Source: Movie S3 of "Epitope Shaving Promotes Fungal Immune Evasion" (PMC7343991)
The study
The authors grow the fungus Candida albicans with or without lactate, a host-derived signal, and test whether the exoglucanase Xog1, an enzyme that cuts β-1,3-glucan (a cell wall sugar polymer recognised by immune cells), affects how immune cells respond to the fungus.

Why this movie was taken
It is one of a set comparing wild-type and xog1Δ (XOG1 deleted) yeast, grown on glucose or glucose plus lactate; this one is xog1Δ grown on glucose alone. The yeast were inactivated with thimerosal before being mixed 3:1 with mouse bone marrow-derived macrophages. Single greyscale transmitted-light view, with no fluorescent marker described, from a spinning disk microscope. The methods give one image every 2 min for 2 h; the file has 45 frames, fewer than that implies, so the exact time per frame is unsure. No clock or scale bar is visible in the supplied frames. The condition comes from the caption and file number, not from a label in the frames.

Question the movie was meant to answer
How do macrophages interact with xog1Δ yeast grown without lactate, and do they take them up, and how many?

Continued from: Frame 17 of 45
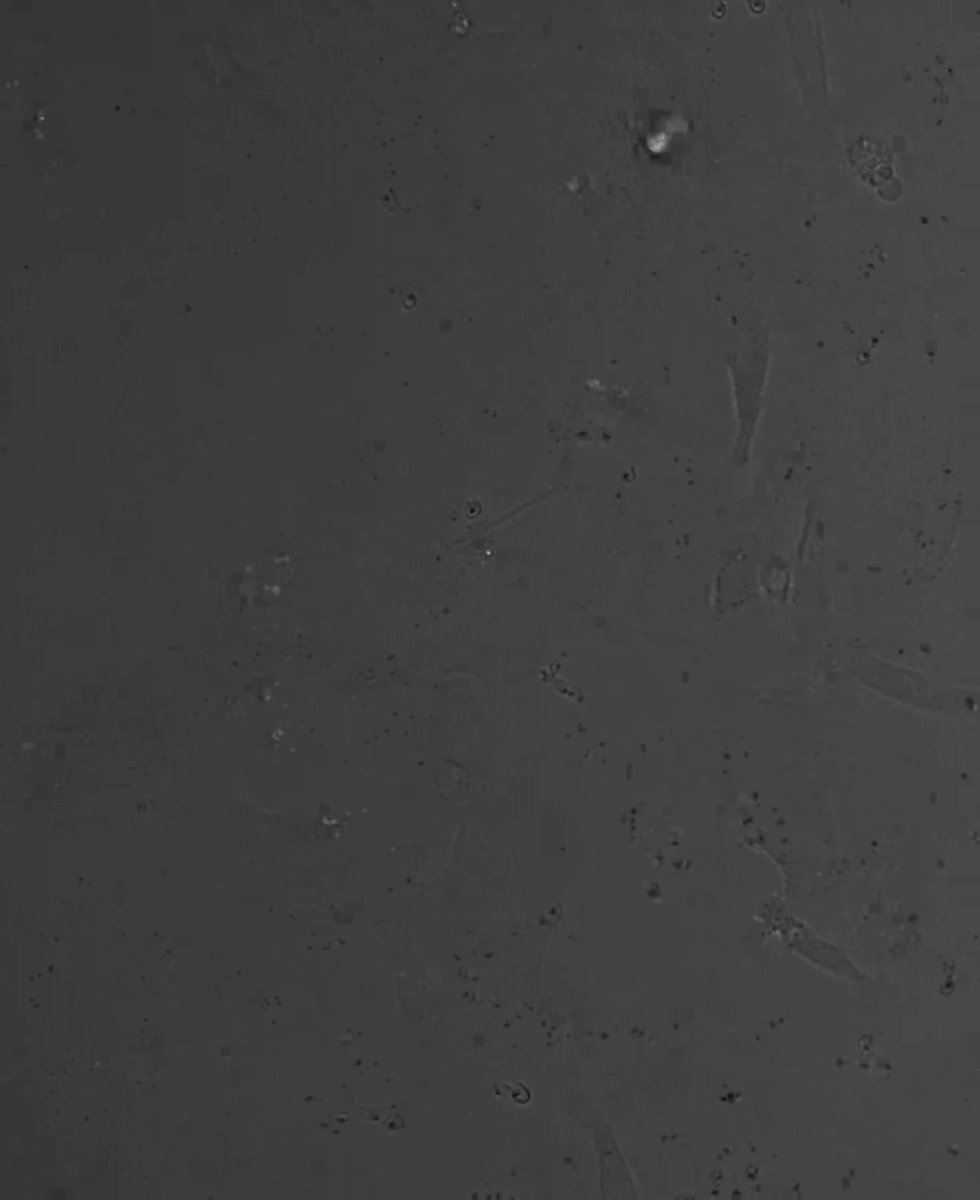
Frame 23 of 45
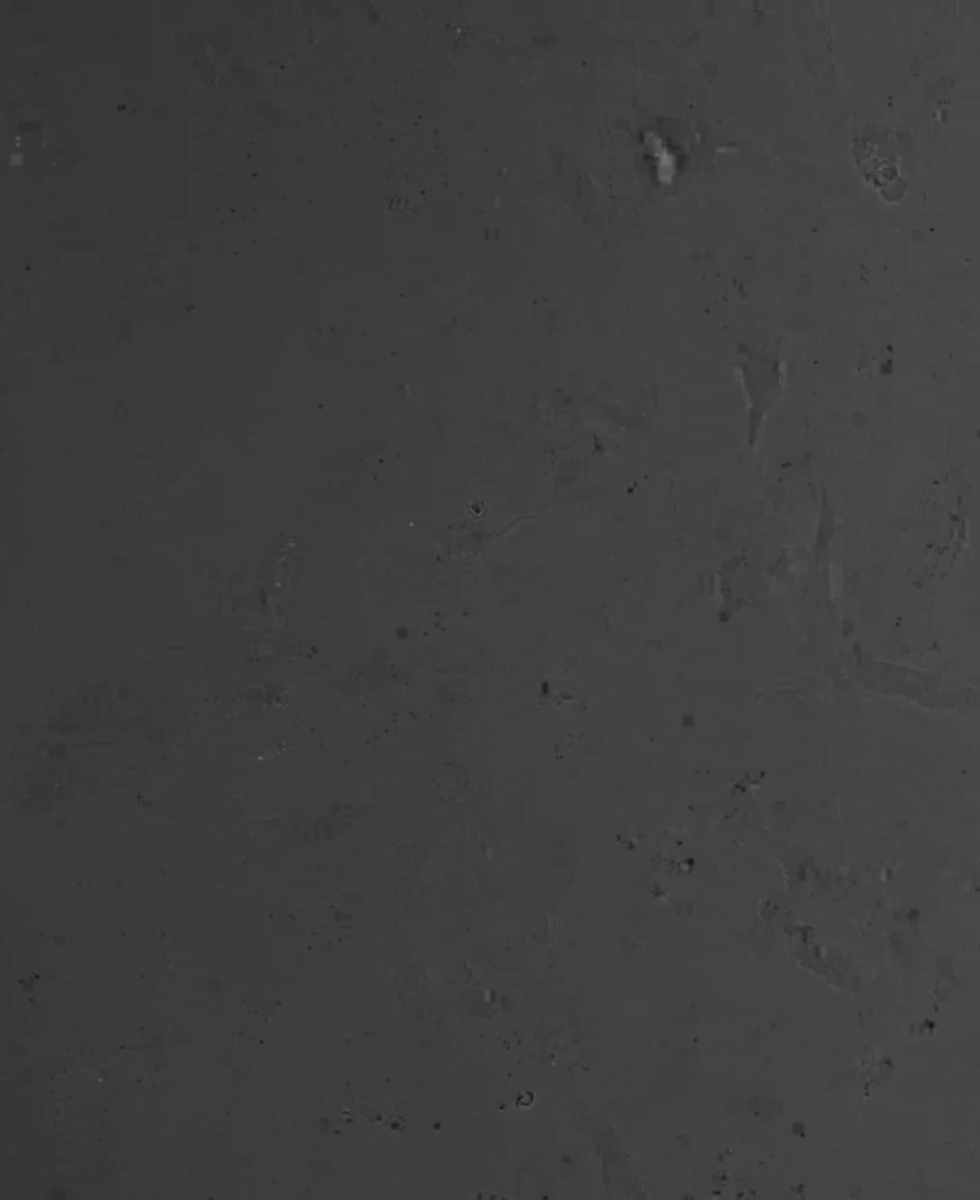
The raised macrophage is still changing shape, so rounding was not a stable endpoint. Its paler lobe is drawn in, leaving a compact round body. A lobe then appears on another side, and the cell gradually lengthens into a dimmer, two-part form. Loss and return of lobes fits actomyosin pressure driving blebs that reseal, or an attempt to respread. Early death or division also remains possible, but I see neither fragments nor two separate daughters, and no yeast is seen entering.

The wedge-shaped macrophage stays in place with one broad and one narrow end. Its narrow tail looks shorter, which contraction could explain, but its ends are fading into a degrading image, so a true change in polarity is not established.

The compact macrophage holds its place, its darker bodies and its smooth lobe. Many yeast, and the small body I followed beside the chain, have faded as focus and image detail degrade; roughly half of the dark yeast-like spots are lost across the field together, so their loss cannot be scored as uptake.

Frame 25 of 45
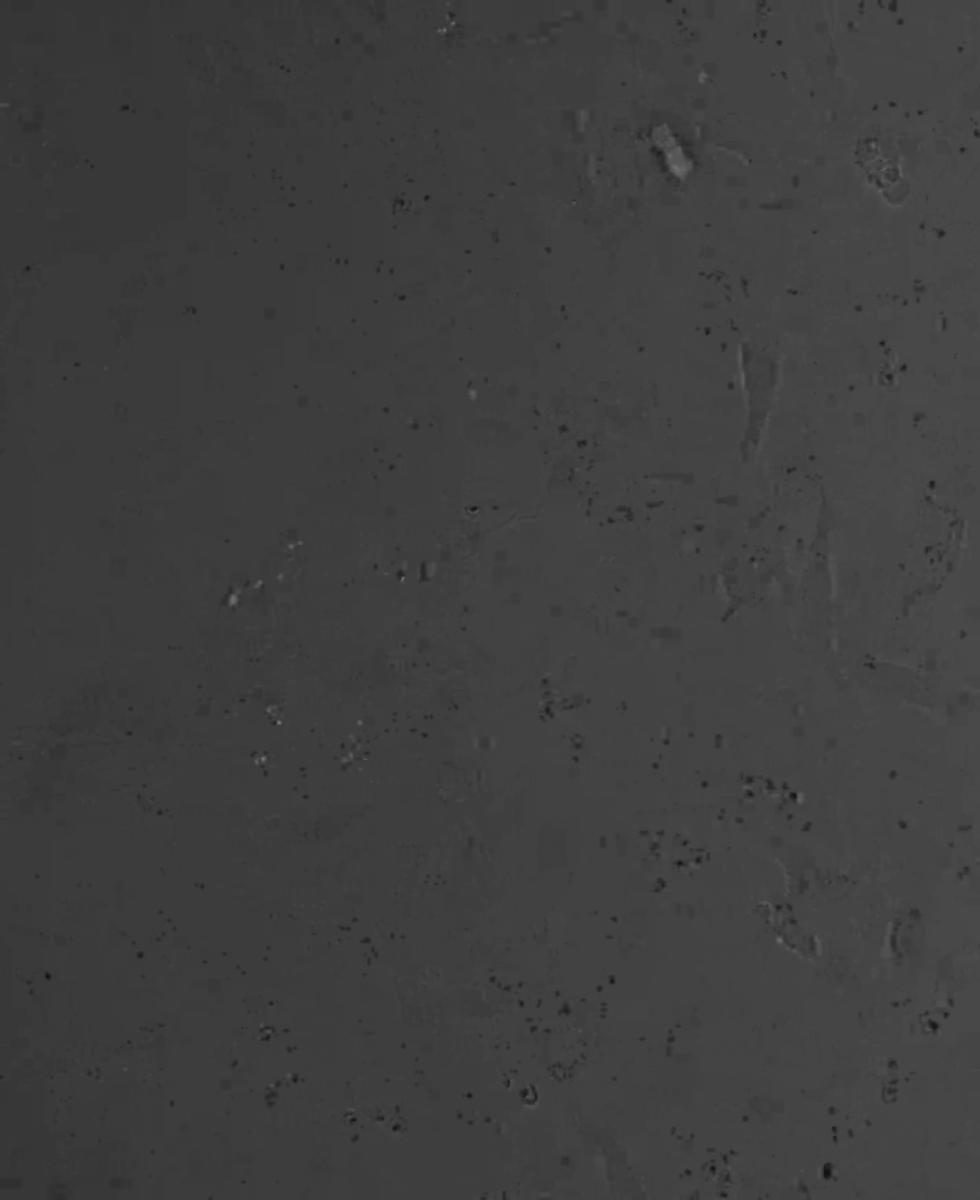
The yeast have not been cleared: dark yeast return across much of the field almost together, singly and in clusters, far too fast and too widely for release from macrophages. Their earlier fading was therefore largely loss of focus or image detail. Many lie with no visible macrophage outline around them, but cells too faint to see could still hold some, so uptake cannot be counted.

The raised macrophage stays compact but its two parts become more equal, the dimmer one broadening. Cortical tension squeezing cytoplasm into a resealed bleb could do this, as could early respreading. The faint waist makes division worth watching for, but the halves remain joined and no cleavage furrow is clear.

The wedge-shaped macrophage shows more of both its ends, but this comes with the general gain in detail, so it need not have protruded. The compact macrophage stays put and keeps its rounded bodies beside its smooth lobe; none visibly enters or leaves, which fits stable contents in a cell that is not moving.

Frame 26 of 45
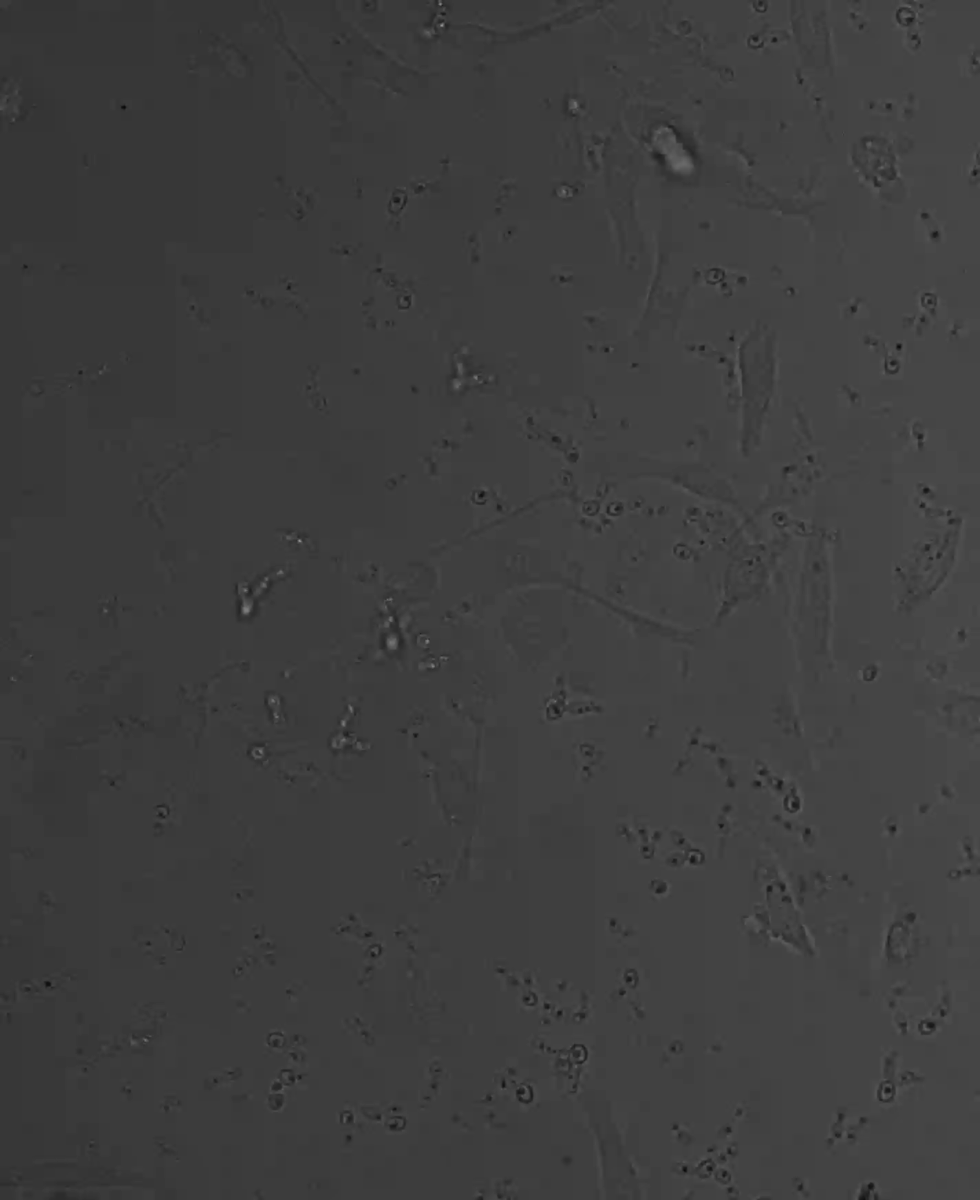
The macrophages have persisted as a broad, spread population: long spindles, sheets and thin processes reappear almost together as focus improves, too widely for simultaneous respreading. Focus loss had therefore hidden adherent cells as well as yeast, and the wedge-shaped macrophage now reads as a spindle.

Yeast lie along that spindle's flank, where contact could let Dectin-1 engage β-1,3-glucan, but no membrane cup is visible. A crescent-shaped macrophage farther along the same side has several dark, yeast-like bodies within its curved outline in both frames. It lies where the granular macrophage wrapped its tip around a yeast, and a faint curved edge stayed there while detail was poor, so it is probably the same cell. That makes it a better uptake candidate, though the bodies could lie on top.

The raised macrophage keeps two joined lobes with a smoother outline, so no division is shown. Faint flat margins reappear around and below it, which fits a raised cell lying on or beside spread ones. The compact macrophage still holds its bodies and its smooth lobe, now paler.

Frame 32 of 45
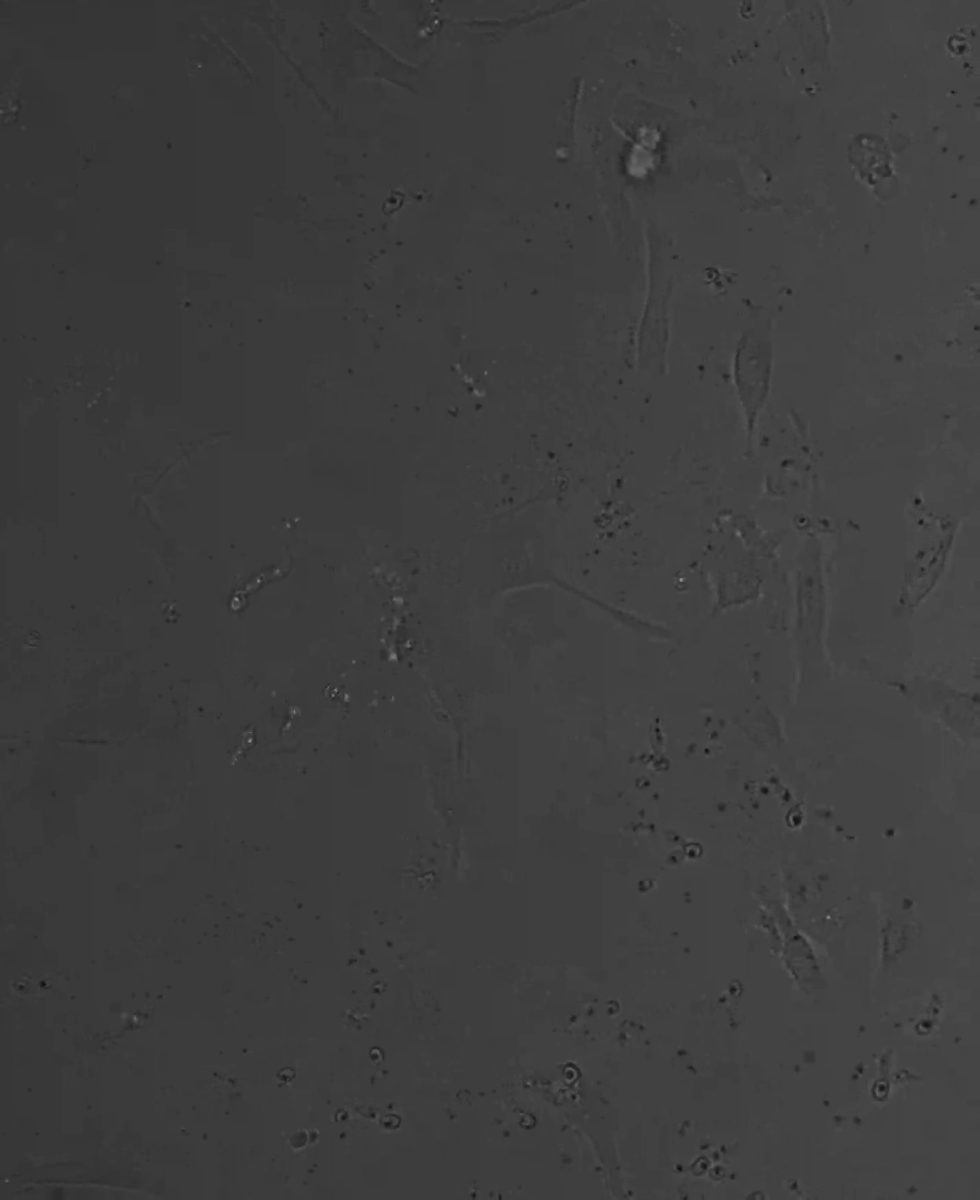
The macrophages are still remodelling, and lasting yeast contact now separates from chance contact. The crescent-shaped macrophage keeps four or five dark bodies in nearly the same arrangement within its outline, which strengthens it as an uptake candidate. Two yeast just outside its upper tip hold almost as steadily, however, so firm surface binding could look the same. The spindle loses some of the yeast along its flank without any membrane cup forming, so those contacts were probably loose. Its body gathers around a paler centre, probably the nucleus, as one end tapers to a point.

Just beyond that point, a sheet-like macrophage withdraws a long arm early, then raises a bright ridge, consistent with contraction followed by ruffling.

The raised macrophage first swings round as a two-lobed body. One lobe then becomes smaller and knobbly, and a thin process stands out beside the waist. Renewed blebbing with a retraction fibre would fit, as would early death. Such unequal lobes make ordinary division less likely.

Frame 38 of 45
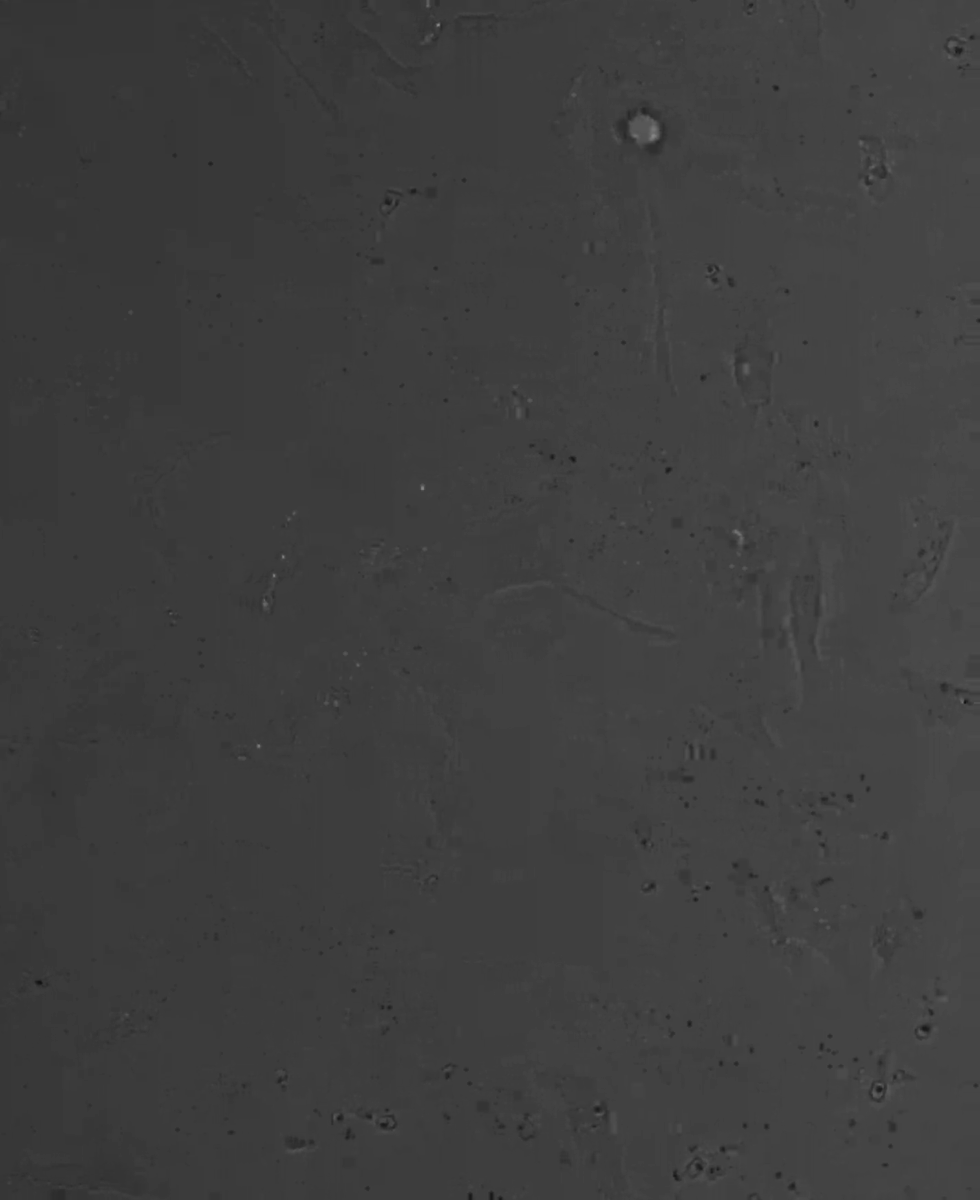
The raised macrophage collapses its two lobes into one, which supports a contractile, blebbing cell over a dividing one. It stays two-lobed with its thin process for most of this interval, then within a single frame becomes a compact, nearly round body and the process goes from view. Resealing and withdrawal of a bleb, with cortical actomyosin pulling in or releasing the retraction fibre, would explain this. The lobe could also have turned beneath the body or pinched off unseen, and early death remains possible; one rounded body does not show that the cell has recovered.

The spindle's pointed end looks blunter and a small bright spot appears within it, but both come as image detail is breaking up there, so neither retraction nor a vacuole or particle can be claimed. The crescent-shaped macrophage keeps its place and some dark bodies, but they are harder to resolve, so the uptake case is no stronger. A central yeast cluster thins without any macrophage visibly engulfing it. Drift probably contributes, and because fine detail fades across the field, its loss cannot be scored as phagocytosis.

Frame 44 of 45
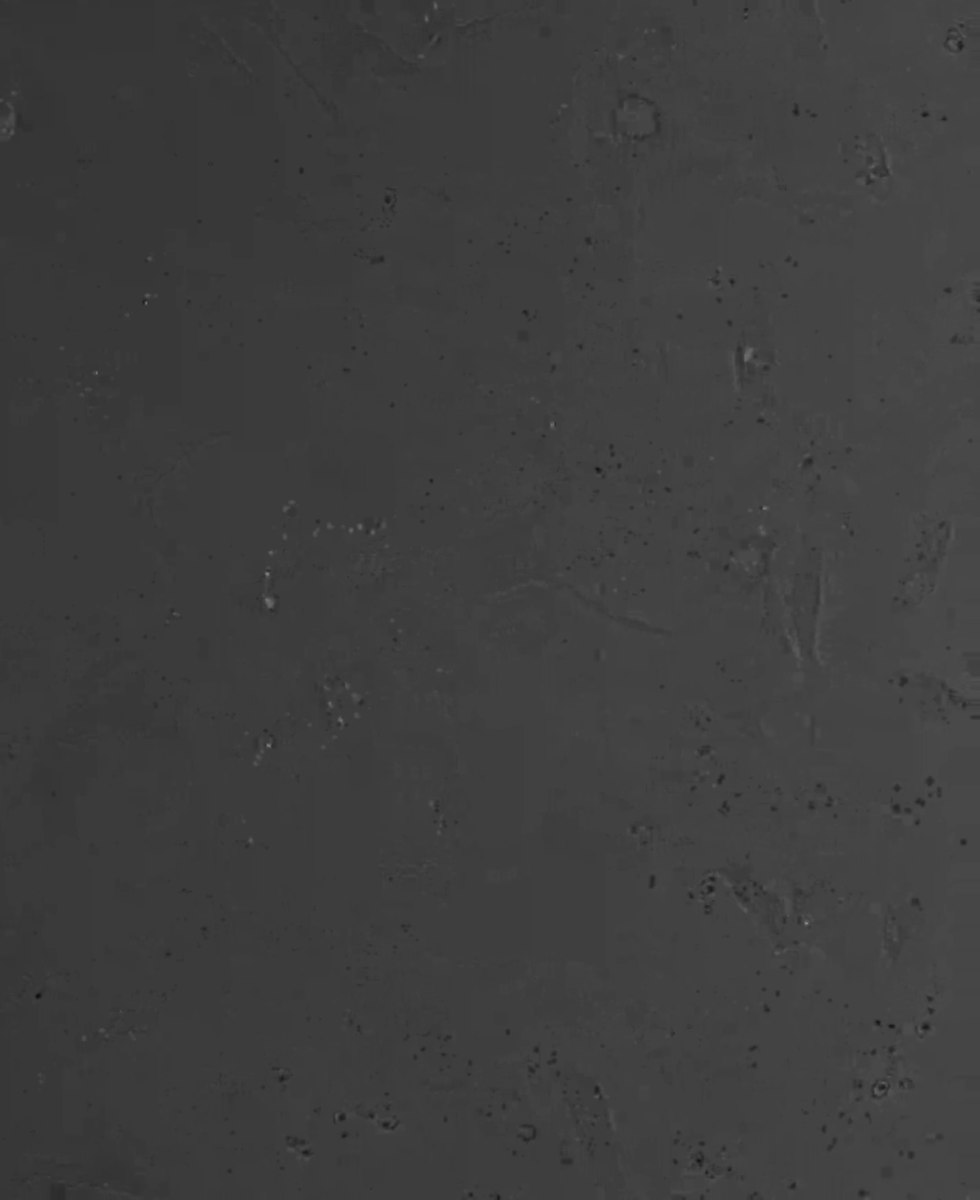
The raised macrophage loses its compact, bright profile and broadens modestly into a paler disc with a ragged rim. It stays round throughout, dims partway, then almost fades out over the last two frames, with a small projection low on one side. Relaxing cortical tension and renewed actin-driven spreading could do this, as could swelling and membrane rupture after injury. Yeast reappear across the field in one step just before the strongest fading, while the disc is still bright, so that step alone does not explain the change; further focus drift or loss of detail still could. Neither recovery nor death is shown. The long strip below it also fades and cannot be called retraction.

The spindle keeps its place, but its outline and the bright spot within it break up from frame to frame, so neither narrowing nor cargo transport can be read from them.

The crescent-shaped macrophage keeps its place and some dark bodies, still compatible with either uptake or firm surface binding. Many yeast remain outside any visible macrophage outline. With no engulfment followed to proven closure, the movie supports contact, wrapping and probable retention but gives no reliable uptake count.

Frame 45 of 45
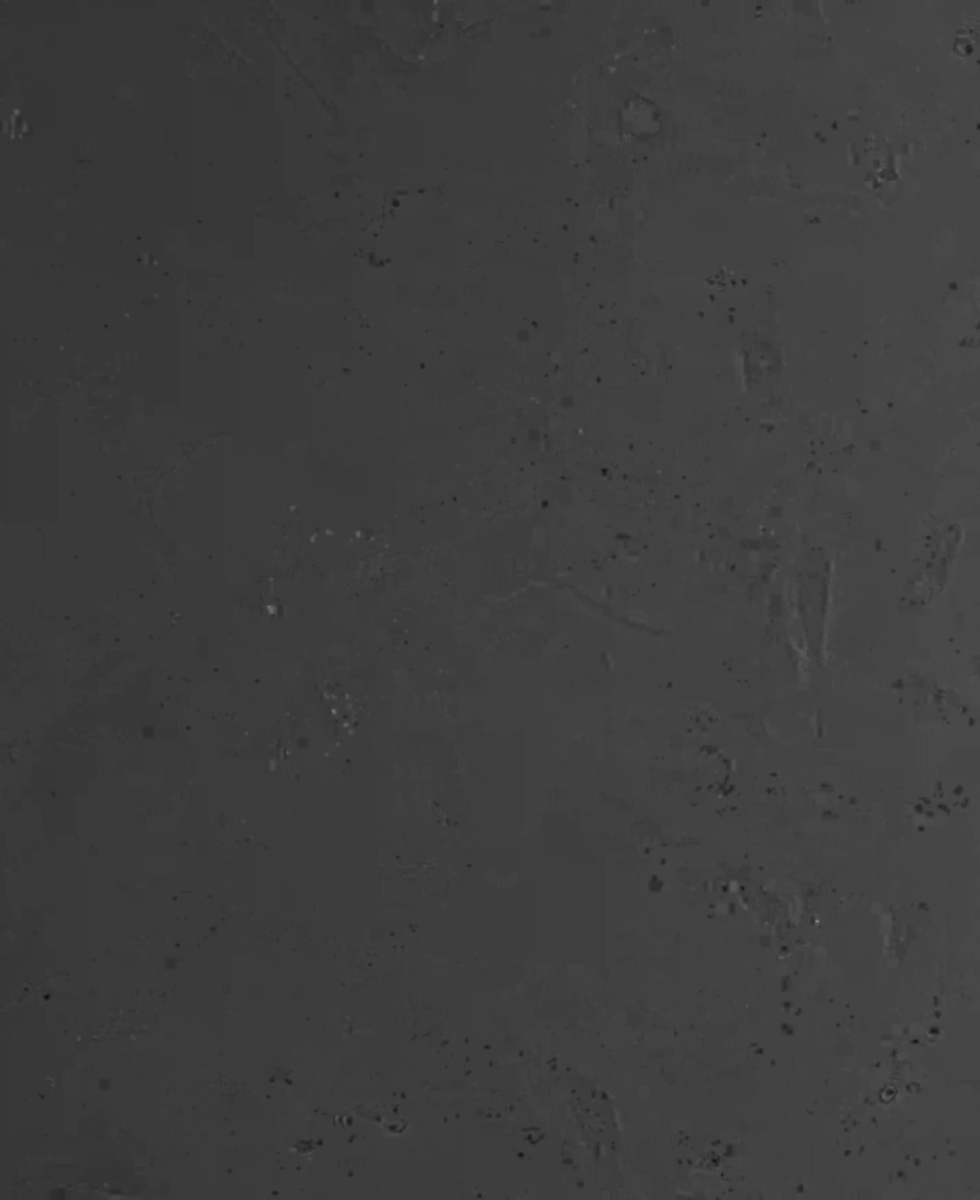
The macrophages finish in place and still adherent, while the loose yeast keep rearranging. The raised macrophage remains a pale, ragged disc; its slight displacement follows the general field drift rather than crawling. It has neither spread further nor broken up, which still does not separate respreading from injury.

A compact yeast cluster beside another slender macrophage becomes looser and less complete, and a short line of yeast becomes clearer just beyond that cell. Because this happens in one interval, fluid movement and a focus change are more likely than uptake or release. Another group now forms an arc, but no membrane cup is visible around it.

The crescent-shaped macrophage keeps its outline and dark bodies, so stable retention remains the best-supported late interaction. Internalisation is unproven, many yeast lie outside visible cells, and any effect of losing Xog1 needs the matched movies.

